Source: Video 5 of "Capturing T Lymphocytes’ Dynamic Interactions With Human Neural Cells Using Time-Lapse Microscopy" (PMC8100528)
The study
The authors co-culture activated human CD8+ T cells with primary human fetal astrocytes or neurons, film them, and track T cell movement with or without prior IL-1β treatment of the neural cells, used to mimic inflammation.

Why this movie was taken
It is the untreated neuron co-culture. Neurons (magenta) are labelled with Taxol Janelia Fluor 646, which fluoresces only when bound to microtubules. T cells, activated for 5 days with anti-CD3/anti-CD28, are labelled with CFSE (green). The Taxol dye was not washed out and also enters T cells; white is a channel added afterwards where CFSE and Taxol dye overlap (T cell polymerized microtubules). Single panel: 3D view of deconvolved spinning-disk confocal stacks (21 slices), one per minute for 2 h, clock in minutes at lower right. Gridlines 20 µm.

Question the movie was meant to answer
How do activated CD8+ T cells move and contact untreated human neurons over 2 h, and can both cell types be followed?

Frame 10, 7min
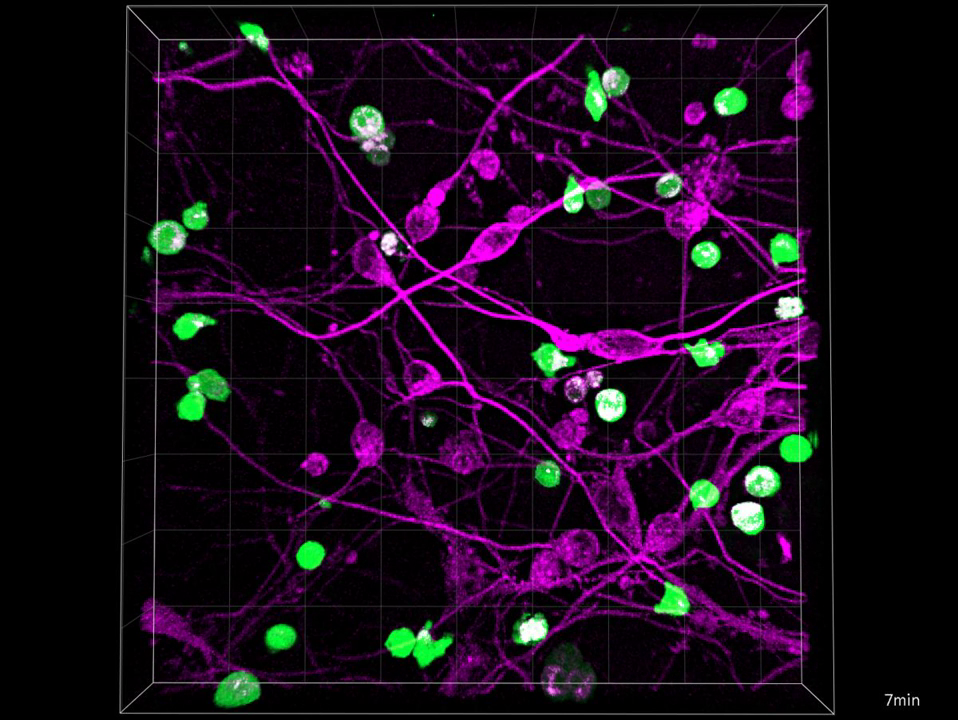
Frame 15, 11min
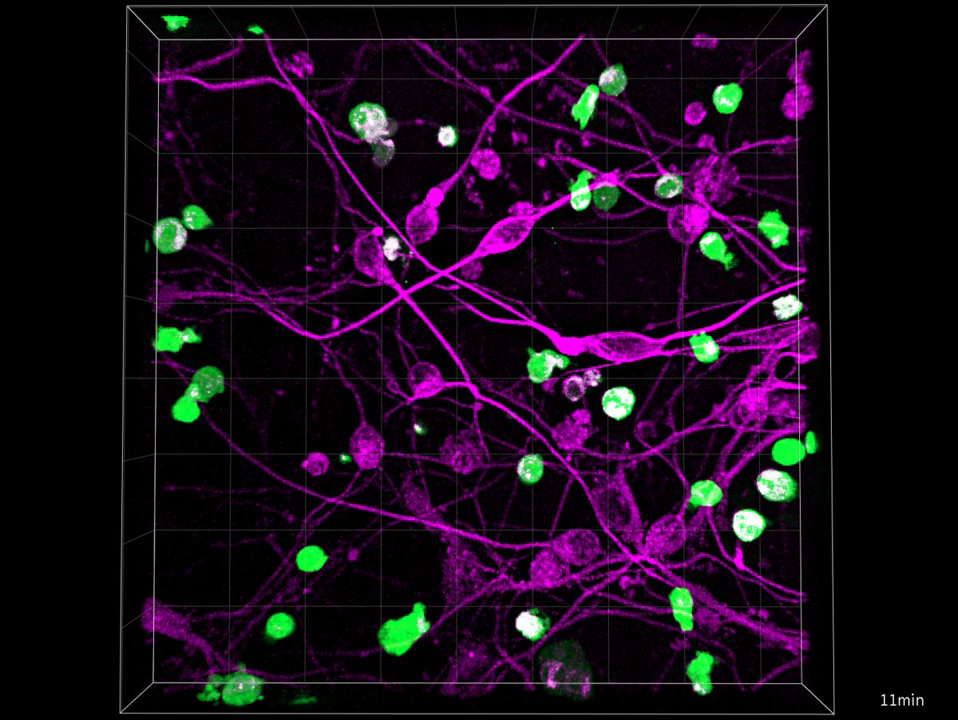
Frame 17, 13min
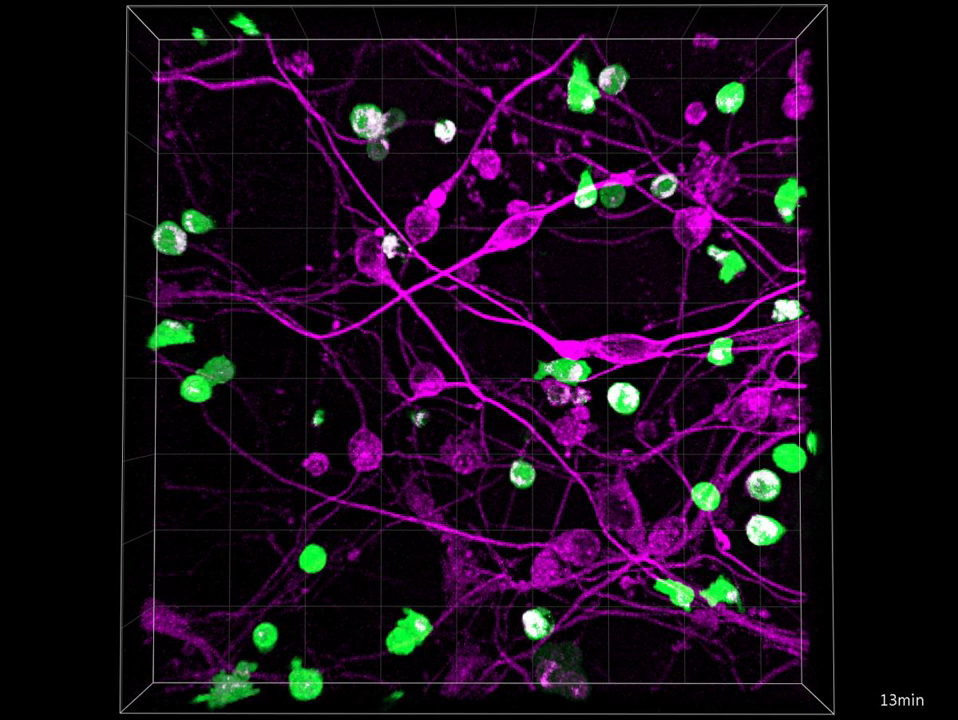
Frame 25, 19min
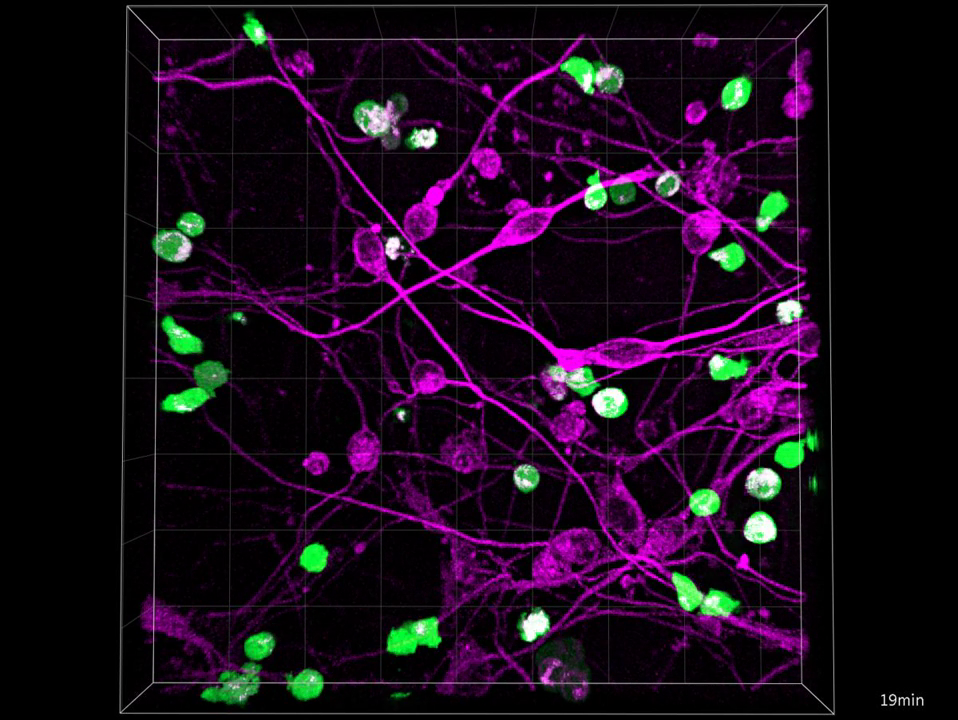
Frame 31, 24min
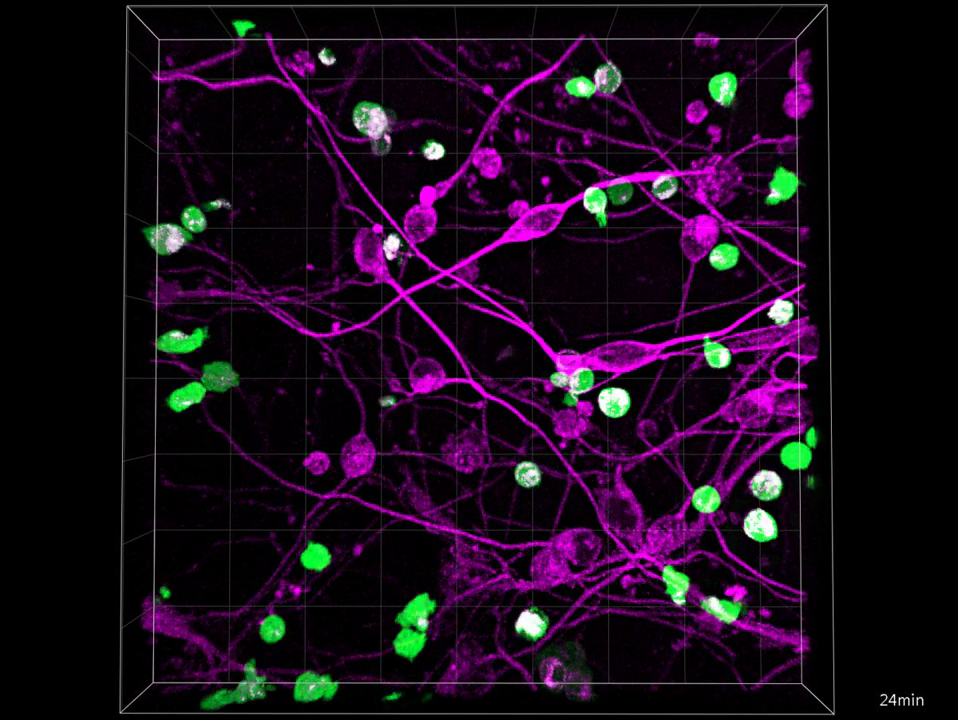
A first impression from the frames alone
Overlap signal changes from one compact spot to scattered mottling in a T cell that then never crawls. Seen: on arrival this T cell has CFSE with one small bright overlap spot, and at about 10 min it puts out a faint wisp-like process. Within minutes the overlap becomes mottled, and by about 40 min it covers much of the cell. The cell then stays round in almost the same place to 120 min. Established: T cell microtubules normally radiate from one organizing centre, and taxanes can promote microtubule bundles away from it. Inference: the movie may catch the probe reorganizing the T cell microtubule array, not just labelling it. This is more specific than the population trend because the geometry changes within one tracked cell. Dye accumulating above the overlap threshold, or settling through the imaged depth, could look similar.

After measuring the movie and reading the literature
Dye fills an arriving T cell over time
A T cell that lands among neurons with one bright spot of microtubule dye grows brighter and more evenly filled over two hours; build-up of dye under a saturated display is enough to explain most of this, and the movie cannot show whether the dye also rearranged the cell's microtubules.

The tests that would decide this, the raw Taxol channel in 3D and a dye-free tubulin reporter, cannot be run from these files. What follows is a judgement on display pixels, with one cell at its centre.

The cell behaves broadly as described. It appears in frame 10 with one small overlap spot, shows a faint wisp, becomes mottled, and ends almost entirely white, staying round and nearly still. It is not special in brightening: 27 of 33 initially overlap-poor tracks in the two neuron movies gained dye, neurons did not, and Figure 1E shows the same trend. The paper says the dye could not be washed out and stains T cell microtubules.

The claimed change of geometry is weaker. The single-spot state is one frame, while the cell is still moving. From frame 11 the brightest point sits at the display ceiling, so a central focus cannot be seen to grow while the dim regions climb. Such a picture looks like dispersal even if the array never moves. Brightening or offsetting each cell's early images and clipping them brackets the late contrast in 26 of 27 rising tracks. More separate foci appeared in 10 of those 27.

These tests have limited power. When I artificially dispersed the focus of this cell, contrast and focus number shifted only modestly. Between its first and last points the largest focus of the real cell falls from 0.77 to 0.66 of focal area, in the direction of dispersal, and its final state is slightly flatter than my models predict. So simple loading is sufficient for most of the change, but rearrangement is not excluded.

Four cells seen in the montage keep a compact cap in the same dye for about 10 to 80 minutes, which argues against rapid, general scattering. Two of them broaden around rounding, so shape can also matter.

The lack of crawling is ordinary: about 40% of T cells on neurons are classed as round, and T cells also round up in the two astrocyte movies without Taxol dye. Whether dye contributes to arrest is open. Four of seven main-movie tracks slowed before gaining overlap, but none of four in Video_6 did, and 10 uM taxol is known to make T cells spherical and stationary, while 1 uM keeps a convergence point in Jurkat cells.

I judge the spot-to-mottled geometry most likely a display effect of real dye loading (about 65%), and probe-driven rearrangement a minority possibility, near one in eight.

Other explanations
1) Probe-driven rearrangement of the array: about 15%. For: taxane at 2 uM unwashed, late near-uniform cell, largest-focus share 0.77 to 0.66, foci up in 10 of 27 risers. Against: mottling appears within 1-2 min of arrival; foci not up in 17 of 27 risers; in the montage four cells keep a compact cap in the same dye (Video_6 k5, k66, k68; main k75), for about 10 to 80 min. These four were picked by eye; the per-cell dose is unknown.
2) Shape or polarity change: about 10%. For: 2 cap cells (k66, k68) lose focal concentration around rounding (3.30 to 2.05; 2.89 to 1.74). Against: this cell arrives round; pooled correlation of concentration with elongation is near zero (median rho 0.05 and 0.06, 94 tracks).
3) Loss of viability with diffuse filling: about 10%. For: area 584 to 499 px, falling CFSE, late uniform signal. Against: no blebbing seen; CFSE fading is general.
Arrest caused by dye: not shown, not excluded. Slowing before overlap crossed 0.45 (10-frame mean 2.2 px/frame or less): 4 of 7 main tracks, 0 of 4 Video_6 tracks; 2 of those 4 slowed after crossing. Early speed is a little lower in high-overlap cells in the main movie (2.7 against 3.6 px) but equal in Video_6 (2.8, 2.9). T cells round in both astrocyte movies and slow in Video_4 (3.6 to 1.3 px), mildly in Video_3 (4.2 to 3.0).

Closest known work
Nearest: PMC2808253 (opened, passages read): taxol (10 uM, 30 min) leaves most CCRF-CEM T cells spherical and stationary on ICAM-1; in crawling cells microtubules and their centre lie in the uropod. Same: taxane, round non-crawling T cells, rear caps. Differs: five-fold higher nominal dose, unlabelled drug, no time course of the array in one cell.
PMC2586653 (opened): 1 uM taxol in Jurkat cells keeps a convergence point but makes it peripheral (79% against 14%). Differs: anti-TCR glass, fixed time. Argues against rapid loss of a single centre.
PMC8609524 (opened): advises lowest taxane-probe dose and shortest time; off-target vesicle staining. Differs: other probes and cells.
PMC2194920 (opened): taxol crystals can mimic asters. Not tested here.
PMC12701065 (opened): tubulin probe; no T cells in passages read.
Left as new: only an untested possibility, a spot-to-dispersed time course in a bystander T cell under a fluorescent taxane.

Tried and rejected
Global brightening: rejected. Field drift: at most 2 px. Repeated frames removed. Gain alone and offset alone each misfit many cells. Gain-or-offset bracket as proof: rejected, because the synthetic dispersal control largely passes it too. Foci count as a decisive test: rejected, because four-way dispersal raises it only from 1.9 to 2.3-2.6. Elongation as predictor: no pooled correlation. Correlation of focal concentration with median dye (about -0.8): partly arithmetical under clipping. Claim that arrest generally precedes overlap: withdrawn (4 of 11 tracks in two movies). Automatic tracks can swap cells in clusters.

